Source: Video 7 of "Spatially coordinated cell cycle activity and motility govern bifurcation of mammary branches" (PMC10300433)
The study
The authors use live imaging of embryonic mouse mammary glands to ask how epithelial cells behave while branches elongate and new branch points form, and what the surrounding tissue contributes.

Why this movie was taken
It is part of the tests of the role of the mesenchyme. Mammary epithelial rudiments were isolated from E16.5 mouse embryos, freed of mesenchyme, embedded in Matrigel and cultured for 2 days in medium with FGF2 before filming. They come from R26R-mT/mG embryos with or without K14-Cre, so the epithelium expresses mGFP or tdTomato; either is shown in grey and simply reveals tissue shape. Four organoids, numbered 1 to 4, are shown in the top row as maximum intensity projections of 3D confocal stacks; the red box in each marks the region magnified below it. Frames are 30–60 min apart. Printed clocks run from 00:00 to 19:00 (organoid 1) or 23:00 (organoids 2 to 4), in hours. Scale bars 100 µm (top), 50 µm (bottom).

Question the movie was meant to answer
How does the shape of the epithelium, and of its tips in particular, change over time when no mesenchyme is present?

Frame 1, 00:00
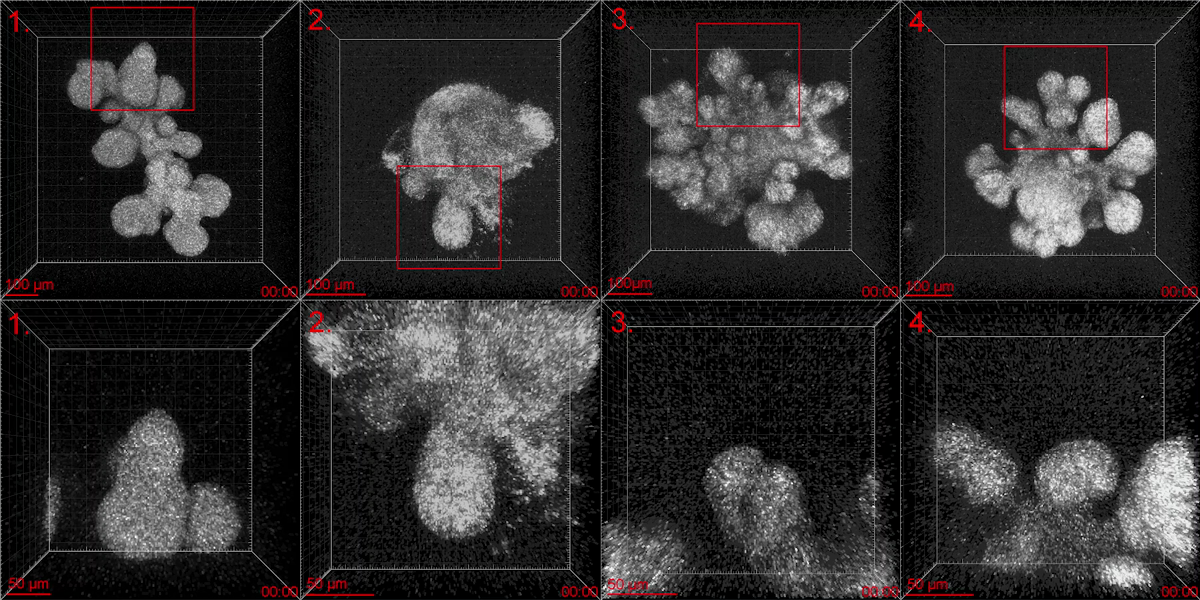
These organoids are embryonic mammary epithelium growing without its normal partner. In the E16.5 gland, an epithelial tree of basal cells in contact with basement membrane and more luminal cells inside invades a mesenchyme that supplies growth factors such as FGFs, remodels matrix and may physically constrain the tips. Known routes to new branches are tip splitting and budding from the side of a duct. Here Matrigel supplies laminin-rich matrix and FGF2 a uniform growth signal, so any patterning of tips must come largely from the epithelium itself. The membrane reporter marks the tissue outline, not cell identity or signalling.

After two days of culture, all four epithelia are already multilobed, so mesenchyme was not needed continuously to get this far, although earlier contact may have primed them. Organoids 1, 3 and 4 carry many rounded buds on short, narrower stalks, whereas organoid 2 has a large swollen body with few buds. The magnified tips start in different states: a tapered tip on a broad base beside a smaller bud (1), a single rounded bulb (2), two lobes separated by a groove, possibly an early cleft or two overlapping buds (3), and a broad, blunt tip (4). Whether they elongate, widen or split needs later frames.

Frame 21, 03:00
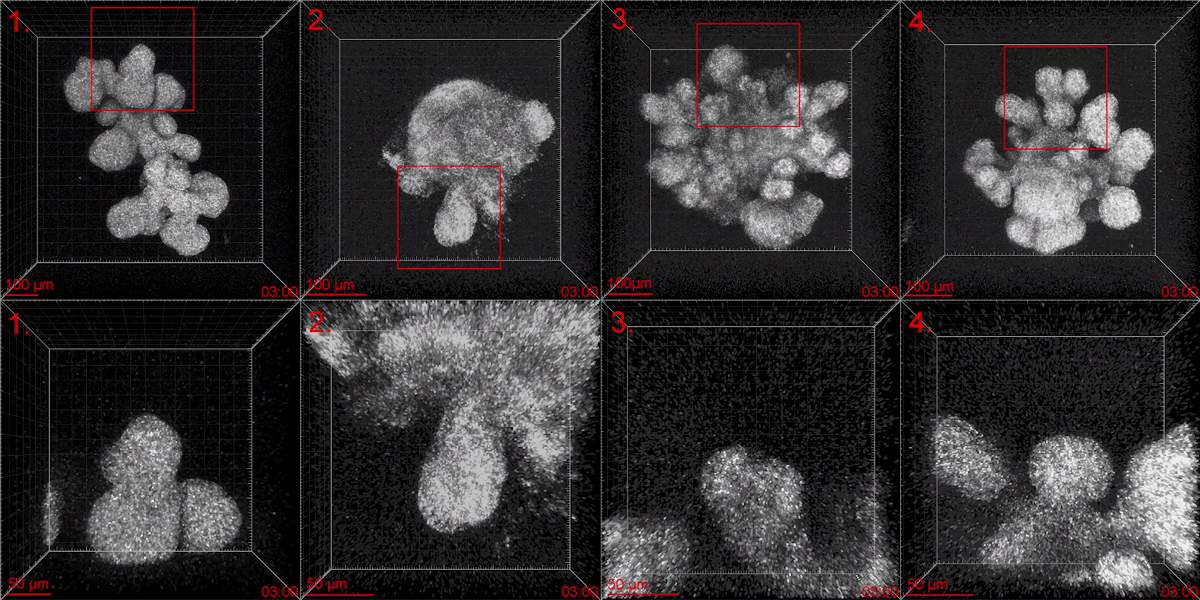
Over these three hours the tips reshape more than they advance, as the epithelium sharpens the boundaries between tip and stalk. In organoid 1 the tapered tip rounds into a knob as a waist deepens between it and its swelling base, yet its end gains no ground. The bud in organoid 2 becomes pear-shaped, with a slightly broader end on a more distinct neck, again without clear outgrowth. The blunt tip of organoid 4 becomes rounder and taller.

The changes are gradual, and reshaping without much advance suggests that cells rearrange and shift position, with surface tension or actomyosin contractility rounding the tips; proliferation may add volume but cannot be seen here. Because no mesenchyme surrounds these necks, mesenchymal squeezing cannot be forming them, although Matrigel or locally deposited basement membrane could still help.

Organoid 3 keeps its groove for most of the interval, but it looks shallower at the end, so it is not yet a secure cleft: it may be reversing, or the lobes may be turning relative to the viewer.

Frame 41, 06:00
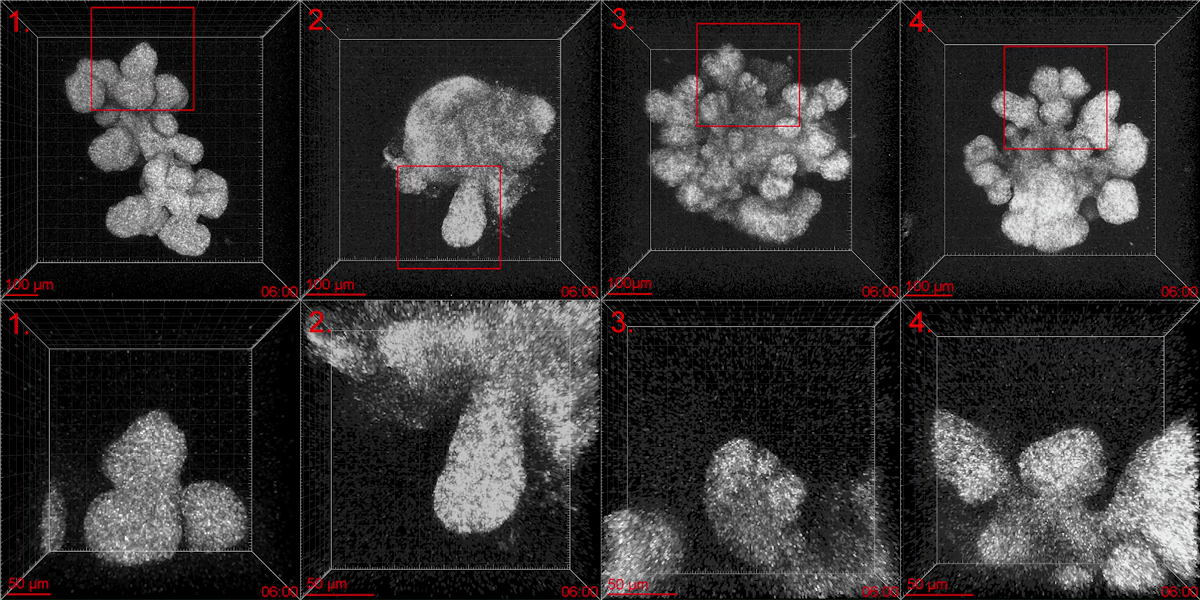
The epithelial tips keep remodelling with little net advance, and a groove in a tip proves reversible. In organoid 3 the two lobes separate sharply at 04:30–05:00, then by 05:30 the notch largely fills. At 06:00 a small bump occupies the old groove, while one lobe still stands out at the side behind a shallower notch, so the cleft has shifted and shrunk rather than vanished. This supports the earlier suspicion that it was not secure. Probably cells moved back into the groove before matrix or contractile tension could stabilise it, although rotation of overlapping lobes could give a similar view.

The bud of organoid 2 becomes a smoother club, its end broad and slightly flattened and its stalk better defined, but its end hardly moves outward. The round tip of organoid 4 broadens, becomes angular and then leans to one side, its leading corner starting to move outward after 05:00. The knob of organoid 1 widens and turns asymmetric while keeping its waist.

With FGF2 supplied uniformly and no mesenchyme, such shape changes probably reflect uneven cell movement or tension within the epithelium. Broadening may precede splitting, but no stable new split has formed in the magnified tips.

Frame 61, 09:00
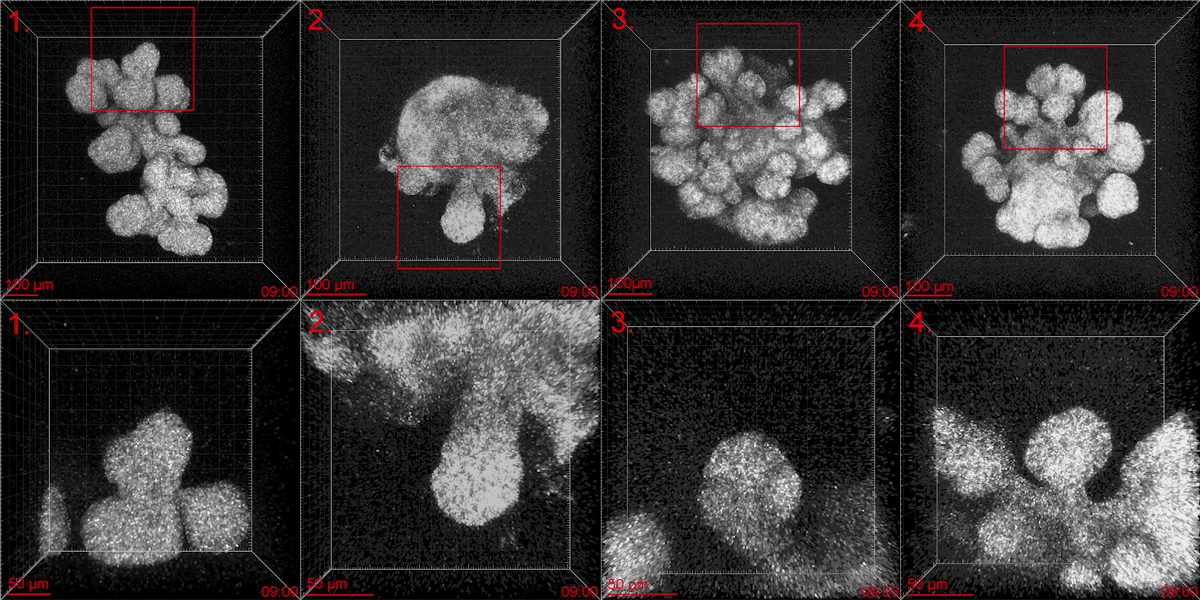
The magnified epithelial tips round up rather than split over these three hours, and one of them also begins to elongate. In organoid 3 a side lobe is still marked off by a notch at 07:00, then shrinks to a shoulder and merges into a nearly spherical tip by 09:00. This strengthens the case that its groove was a transient cleft, although rotation is still not excluded.

The leaning, angular tip of organoid 4 also becomes almost round, and its earlier broadening did not lead to a split in this interval. Its front moves outward by about 15 µm, two or more times as far as the neighbouring buds, while the indentations beside it deepen and its neck narrows. A round head is thus being carried out on a lengthening stalk, unless the branch is tilting into view. The club in organoid 2 becomes a rounder bulb with a clearer shoulder, its end drawing back slightly, and the knob of organoid 1 stays lopsided above a persistent waist without advancing.

Rounding fits cohesive cells rearranging under surface tension, probably from cortical actomyosin and cell–cell adhesion. The narrowing, lengthening neck in organoid 4 suggests that the epithelium, perhaps with the surrounding matrix, can shape and extend a stalk without mesenchyme.

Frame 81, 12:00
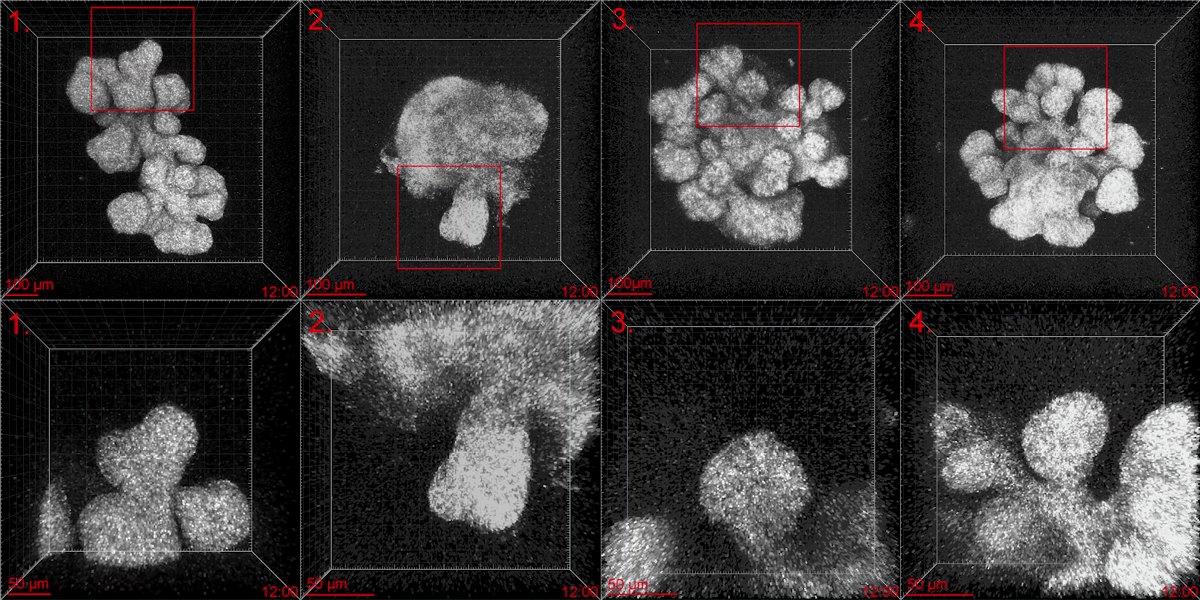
The tips leave their rounded state again, each in its own way, so the rounding by 09:00 was a passing phase rather than an endpoint. In organoid 2 the bulb flattens from about 10:30 into a broad, angular end, with a shallow dent between its corners by 11:30–12:00, while its front barely advances. Other mammary organoids also pass from rounded to flattened to clefted buds when they bifurcate [PMC10112963]. The knob of organoid 1 gains a clearer dip between an oblique end, which pushes out several micrometres, and a side shoulder. Both could be early splits, but organoid 3's groove filled in, so neither can yet be called stable.

The organoid 4 tip keeps elongating: its head, now a tilted oval of nearly unchanged width, moves out by roughly another 10 µm as the stalk beneath it lengthens. Beside it, a single elongated bud gradually resolves into two lobes, possibly a real cleft, although turning of overlapping buds could look similar. The organoid 3 tip widens slightly without a new cleft. Elsewhere in organoid 1, a broad round bud becomes divided by a groove running outward from its stalk side.

Because neighbouring tips under uniform FGF2 behave differently, local cell rearrangement and contractility probably drive these changes, so the epithelium can both extend and reshape tips without mesenchyme.

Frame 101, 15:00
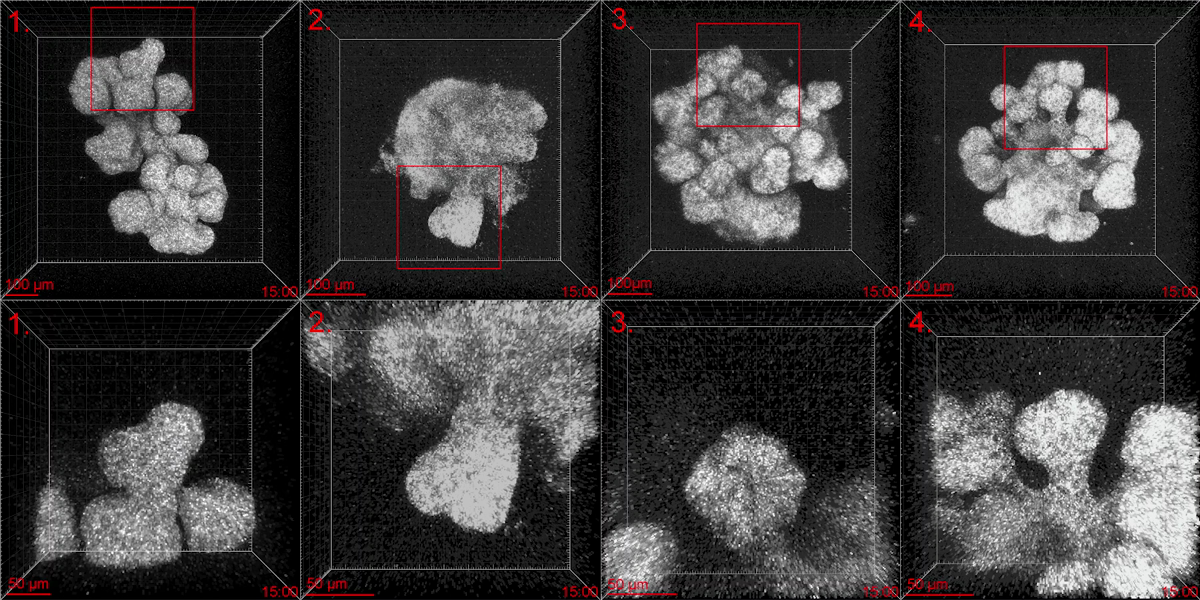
The epithelium now makes a clear cleft on its own, but does not yet hold it at full depth. In organoid 2 the shallow dent deepens to roughly 7 µm by 13:30, setting a small side lobe apart from the main tip. It then becomes shallower, leaving a heart-shaped end by 15:00 as the side lobe broadens. Rounding, flattening and then clefting thus followed one another here, without mesenchyme to press in the groove. Cells slow down near the cleft in other bifurcating mammary organoids [PMC10112963], so a slower spot between two outward-moving groups is plausible here; the partial filling suggests it is not yet anchored, although turning of the lobes could exaggerate the change.

Splitting is not confined to this tip. At the far end of organoid 2's swollen body a notch now separates two lobes, and in organoid 1 the grooved bud away from the magnified tip becomes two rounded lobes. The dip in organoid 1's magnified tip also persists.

The organoid 4 tip stops advancing after about 14:00 and straightens from a tilted oval into a rounded cap on a narrow neck, while the lobes beside it enlarge and crowd together. The organoid 3 tip widens to about 90 µm without clefting and hides its stalk, perhaps by tilting toward the viewer. In this interval the magnified tips gain width more than length.

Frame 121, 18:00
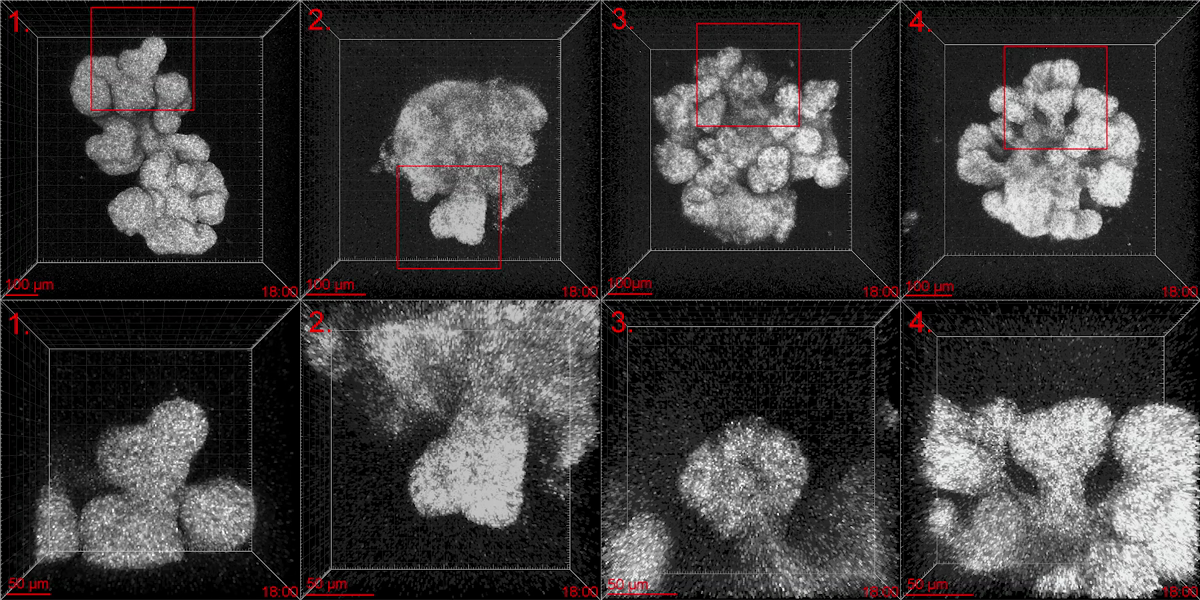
The epithelium of organoid 4 turns from elongating to spreading. Its cap widens sideways into an asymmetric fan while its front draws back by about 7 µm. It now flares gradually from its stalk, so the sharp neck seen earlier is partly relaxing. Cells are probably spreading laterally within the tip, perhaps with some shift between stalk and tip. The gaps to neighbouring buds close in projection, but overlap in depth could look like contact, and there is no sign of fusion. A faint dip in its top around 16:30 does not become a cleft.

Organoid 1 does the opposite: its oblique end pushes out by about 6 µm by 18:00, while the dip beside it stays 8–10 µm deep, so the side lobe is being left behind rather than absorbed. Its other grooved bud also stays divided. The cleft in organoid 2's magnified tip flattens by 16:00, then reappears between two blunt lobes and remains shallow at 18:00. Its return at much the same place hints at a lasting local difference in tension or adhesion, even though the groove does not deepen.

The organoid 3 tip becomes scalloped and its stalk shows again, consistent with the suspected tilt, but no single groove dominates.

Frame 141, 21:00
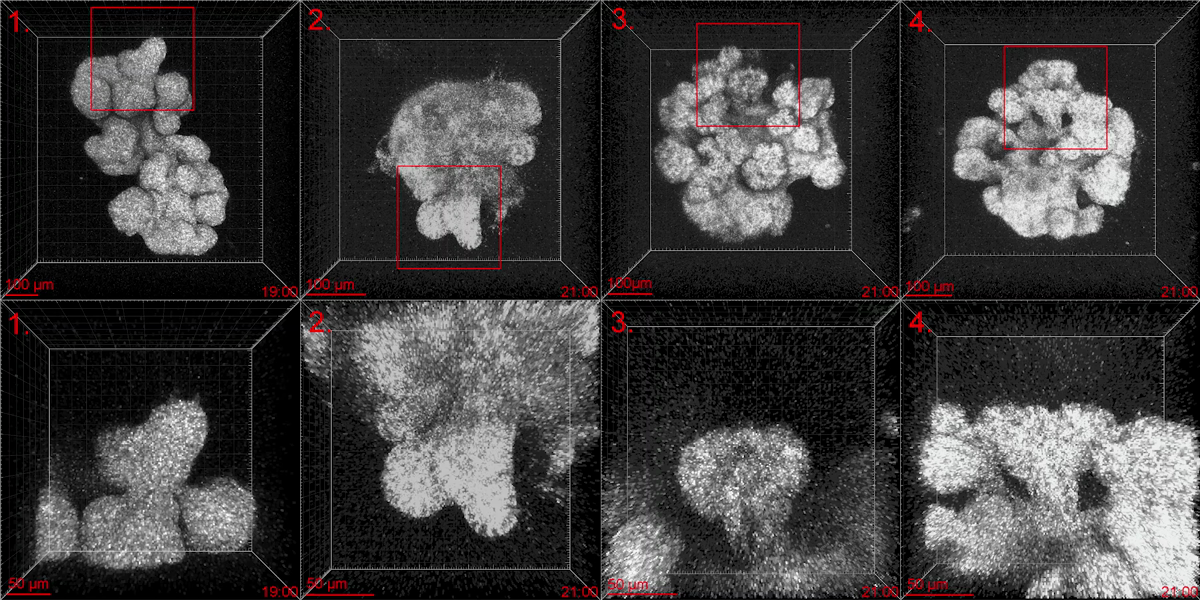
The epithelium of organoid 2 now commits more convincingly to a split. Its shallow cleft deepens to about 10 µm by 19:00–19:30, then opens into a wider notch and is still there, slightly deeper, at 21:00. As it opens, the side lobe becomes larger and rounder while the main lobe narrows and points outward, so one broad tip becomes two unequal, diverging tips. Cells probably stream into both lobes while the cleft floor lags, held by tension or newly deposited basement membrane. Its repeated return at this place supports a lasting local difference, and no mesenchyme is there to impose it, though lobe turning may exaggerate the depth. On the same organoid's body, the notch between the two end lobes deepens as well.

The organoid 3 tip smooths its scallops into a broad cap on a clearer, narrower stalk, so those bumps were not committed clefts. In organoid 4 the fan flattens and crowds its neighbours, with only shallow dips along its front. Organoid 1's record ends at 19:00 with its tip still two-lobed: the dip has kept roughly its depth, so the split is incomplete but has not reversed, and the groove in its other divided bud remains.

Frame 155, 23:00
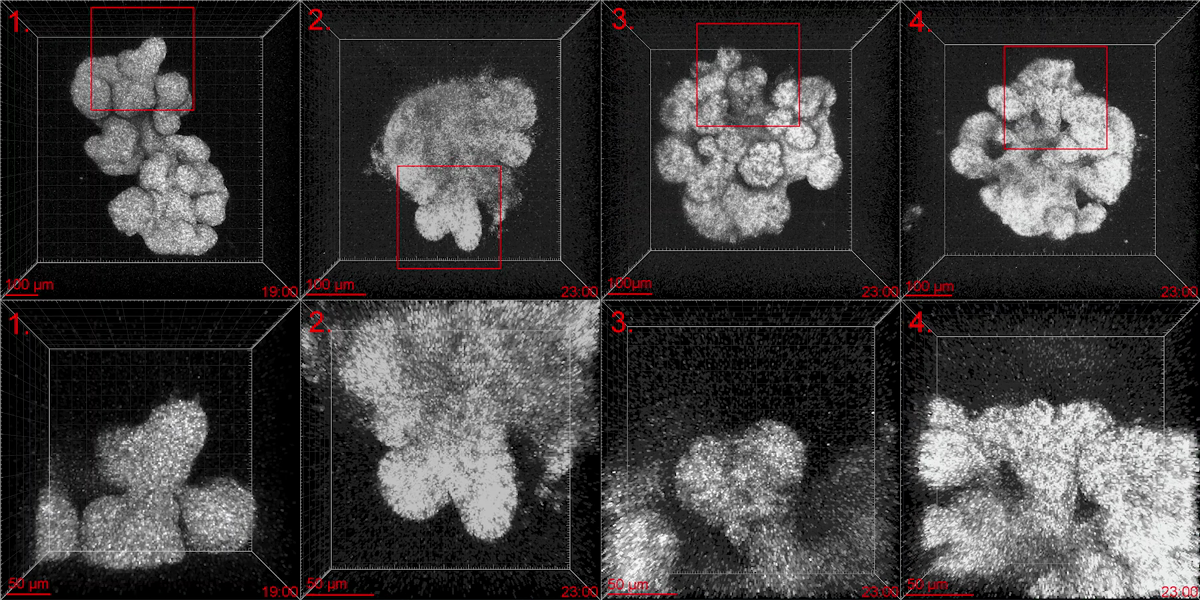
The epithelium of organoid 2 keeps its split to the end of the record. The notch narrows into a sharp crevice, about 17 µm deep, whose floor recedes slightly, while the main lobe widens and rounds until the two lobes are nearly equal. Their ends hardly advance, so the lobes separate mainly by swelling on either side of a held cleft. Tension or basement membrane probably anchors its floor, but neither is labelled. About four hours of persistence makes this the most convincing split among the magnified tips, achieved without mesenchyme. The notch at the end of the same organoid's body also holds and sharpens, its two lobes becoming rounder.

The organoid 3 tip bulges on one side by 22:00 and has a dent between two unequal lobes by 23:00. Its earlier grooves filled in and its stalk seems to shift, so this may be a new cleft or a tilt. Organoid 4's broad front becomes more scalloped, without one dominant cleft.

Overall, mesenchyme-free epithelium can widen, round, cleft and for a time elongate its tips. Some clefts reverse and others hold, and organoid 4's advance gave way to spreading. Mesenchyme may therefore help stabilise or direct branching, but these four organoids cannot show that by themselves.

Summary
The mammary epithelium, given laminin-rich Matrigel and uniform FGF2, rounds, widens, clefts and in one case elongates its tips without mesenchyme. At 00:00 all four organoids are already multilobed, so earlier mesenchymal priming is possible; E16.5 rudiments branch in such culture but E13.5–E15.5 ones do not [PMC10959526]. By 03:00–06:00 the tips of organoids 1 and 2 become a waisted knob and a club, and organoid 3's groove shrinks. By 09:00 the tips of organoids 3 and 4 have rounded. Organoid 4's head then rides outward on a lengthening stalk, almost 40 µm in total by about 14:00 (part of it shared with neighbouring buds), before drawing back about 10 µm, becoming a fan by 18:00 and a scalloped front by 23:00. Organoid 2's tip flattens at 10:30, clefts by 13:30, partly fills, then clefts again and from about 19:00 holds, ending as two nearly equal lobes. Organoid 1's end advances from about 09:00 to 18:00, leaving a side lobe behind a dip that persists to 19:00. Organoid 3 becomes two-lobed again only at 23:00. Outside the magnified tips, a bud in organoid 1 and the body of organoid 2 also divide and stay divided. Cell rearrangement, contractility and basement membrane probably drive these changes, with proliferation adding volume, but none is resolved here.

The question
Without mesenchyme, tips repeatedly round, widen, flatten and indent, asynchronously. Outward advance is uneven: sustained for hours in organoid 4, smaller in organoids 1 and 3, almost absent in organoid 2. Meanwhile the outlines of all four organoids become more compact, as swelling lobes fill the spaces between branches. Some clefts fill in, but a tip can split: organoid 2 goes from club (06:00) to angular end (12:00), shallow two-lobed tip (18:00) and clear bifurcation (23:00). This agrees with a report that isolated E16.5 epithelium retains both tip bifurcation and side branching in mesenchyme-free culture [PMC10959526]. The movie answers the descriptive question clearly for outline shape, but only partly for true 3D shape, because projection can hide tilt and overlap. In the study's Videos 1 and 2, one branch of an intact gland lengthens for 14 h with no wide cap, and another lengthens while widening and then splits with no filling-in in the frames compared. Single chosen branches cannot establish what mesenchyme adds, but they suggest that sustained elongation and steady clefting are worth testing.

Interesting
First, organoid 2's cleft fades and returns at nearly the same place before it holds. This could mean a lasting local difference in tension, adhesion or cell speed; moderate confidence, one tip. Live myosin and basement membrane reporters, with laser ablation of the cleft floor, would test it.

Second, organoid 2's swollen body is nearly smooth at its far end at 10:30–12:00, is notched by 13:30–15:00 and carries two rounded lobes there by 23:00. The epithelium may be able to bud from a broad surface as well as split tips, or a fluid-filled lumen may be collapsing around existing folds. The lobing is clear, its cause uncertain; lumen and nuclear labels with cell tracking would separate these.

Third, organoid 4's stalk narrows and lengthens from about 06:00 to 14:00, then flares by 18:00 as the cap spreads and its front retreats. The tip–stalk boundary may therefore be plastic, with cells moving between the two, or crowding by swelling neighbours may block further advance. Low to moderate confidence, since tilt could contribute; photoconverting stalk cells and following them in 3D, with and without myosin inhibition, would test it.

